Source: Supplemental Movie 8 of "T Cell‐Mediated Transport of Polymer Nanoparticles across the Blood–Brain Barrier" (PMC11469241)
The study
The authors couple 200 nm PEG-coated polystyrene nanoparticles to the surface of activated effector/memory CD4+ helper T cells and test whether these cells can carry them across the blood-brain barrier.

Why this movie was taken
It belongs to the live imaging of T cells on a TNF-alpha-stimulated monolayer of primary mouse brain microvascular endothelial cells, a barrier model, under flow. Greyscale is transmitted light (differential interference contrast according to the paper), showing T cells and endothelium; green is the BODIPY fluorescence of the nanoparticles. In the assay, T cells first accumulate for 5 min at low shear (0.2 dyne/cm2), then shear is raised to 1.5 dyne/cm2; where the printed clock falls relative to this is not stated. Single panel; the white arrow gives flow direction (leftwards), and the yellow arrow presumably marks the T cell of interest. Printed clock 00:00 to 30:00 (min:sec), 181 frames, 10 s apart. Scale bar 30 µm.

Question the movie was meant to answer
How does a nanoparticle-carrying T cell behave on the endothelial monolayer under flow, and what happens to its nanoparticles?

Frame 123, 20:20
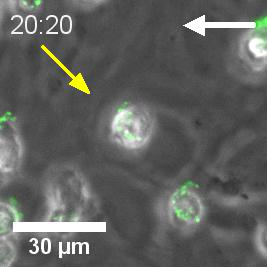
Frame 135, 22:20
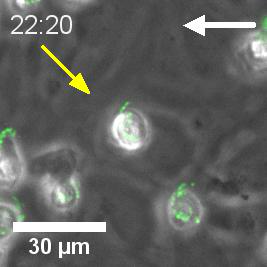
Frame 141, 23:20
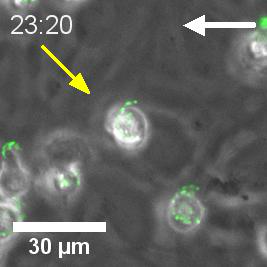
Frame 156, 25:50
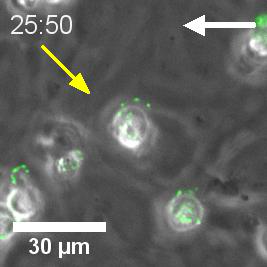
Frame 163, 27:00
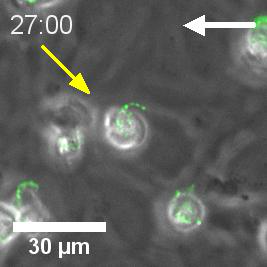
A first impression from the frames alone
A dark front and a bright cargo-bearing knob travel together for nearly 10 min: possible migration with only the front under the endothelium. Seen: from 20:20 to 30:00 this cell keeps two compartments, a low-contrast front and a compact bright rear holding the particles, joined by a narrow neck, while moving tens of micrometres. Established: dark front plus bright rear is the usual sign of partial diapedesis, normally read as a transient state at one site. My notes favoured luminal crawling because the neck moves. An alternative is that the front advances beneath the endothelium or along an opening junction while the loaded rear stays luminal and is dragged. If so, bulky particle cargo at the rear could hinder the last step of passage, which bears directly on the carrier idea. This is inference; a flat lamella on top is still somewhat likelier.

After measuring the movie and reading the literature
Dark-fronted, bright-tailed T cell probably just crawls
One nanoparticle-carrying T cell that glides for about nine minutes with a flat front and a bright loaded tail is most likely crawling on top of the vessel lining, because its front keeps the bright halo that three crossing or crossed cells had lost, and a labelled crawler and an unloaded cell look much the same.

No depth imaging exists for this cell, and I did not compare how often or how long loaded and unloaded cells show this shape. What follows rests on phase optics and one cell.

The cell is real. From about 21:10 a T cell beside the arrowed one advances with a broad flat front and a compact bright rear carrying its particles. The rear moved 30.7 um net from frame 129, across the flow, with the front 6-12 um ahead. The word 'dark' needs correcting: the front is dim beside its rim and rear, but brighter than the monolayer by a median of 14 grey levels.

The halo is the useful sign. The supplement lists a phase objective, and the same laboratory writes that phase-bright T cells are above the endothelium and phase-dark ones below. I measured how much of each front sector is darker or brighter than background. In three cells that were crossing or had crossed (Movies 4, 7, 10), dark exceeded bright in 10 of 10 frames. In the candidate this happened in 0 of 8. In three luminal cells it happened in 2 of 20, so single frames can mislead, but the groups stayed apart when centres, radius and threshold were varied. One contaminated late frame of the Movie 4 crossed cell scored the other way and was left out.

The shape also occurs in crawlers. The labelled crawler of Movie 2 has a loaded knob, neck and splayed front while its rear is displaced 87 um; its front rounds up and flattens again within 80 s. One unloaded cell in Movie 9 travels with a rear knob, stalk and haloed front, so cargo is not required for the shape. By contrast, the partly crossed Movie 4 cell keeps its rear almost in place, and in Figure S12 a loaded uropod is left behind rather than dragged.

Luminal crawling with cargo at the uropod is the best reading, about 87% including only crawling without resolved probing; small protrusions through the monolayer, known from electron microscopy, may be present unseen.

The paper does not discuss this cell, but it shows loaded crawlers of this shape, counts incomplete diapedesis (18% loaded, 3% control) and already proposes that cargo slows passage. Nothing new is left, and this cell gives no evidence that cargo hinders the last step; that was not tested here.

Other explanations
(a) Front under the endothelium or along an opening junction, loaded rear dragged on top: about 4%. For: neck in some frames, bright rear, low-contrast front. Against: halo kept in 8 of 8 frames, dark fraction at most 0.09, moving neck, 1 labelled crawler and 1 unloaded cell alike; no opened junction or trace seen along the path, by eye only. (b) Luminal crawling plus small invasive protrusions below: about 8%. Electron microscopy of this cell system shows such protrusions; not resolvable here; not the first reader's claim. (c) Focus change, two overlapping cells or tracking error: about 1%; parts move together over many frames and neighbours stay in focus.

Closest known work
Nearest opened: PMC11469241 (source): same assay, loaded uropod in crawling and in incomplete diapedesis, with counts; this cell not discussed. PMC3560242 (opened, passages): same laboratory's assay; phase-bright T cells crawl on the apical surface, phase-dark T cells beneath; has a 'crawling/partial diapedesis' category; unloaded cells. PMC8121105 (opened, passages): CD4 effector/memory T cells on pMBMECs send protrusions into and across the monolayer before nuclear passage; no cargo, and no travel while half through in the passages read. PMC5810271 (opened): separates crawling on top, crossing and crawling beneath; 11 of 40 cells pulled back sub-endothelial pseudopods; no dragged luminal rear in the parts read. PMC10431918, PMC13694715 (search abstracts only): failed uropod detachment in extravasating neutrophils. What is left as new: nothing beyond one more example of a loaded crawler.

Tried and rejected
Front under endothelium: disfavoured by the halo measure, which detects 3 of 3 crossing or crossed cells (10 of 10 frames) and does not detect the candidate (0 of 8). Cargo as a requirement for the shape: against it is 1 unloaded Movie 9 cell. Drift or spliced frames: none in this interval. Core brightness alone does not discriminate (Movie 4 luminal cores -30 to +86), so dark and bright fractions were used. Later Movie 4 frames 75-90 of the crossed cell scored dark 0.56, bright 0.26, with frame 90 bright above dark (0.45 against 0.33); they are contaminated by the adjacent luminal cell and were left out of the reference, which favours my reading slightly. First tracking script failed on an import and was rerun. Literature searches for cargo-hindered passage or travel while half through gave no match.

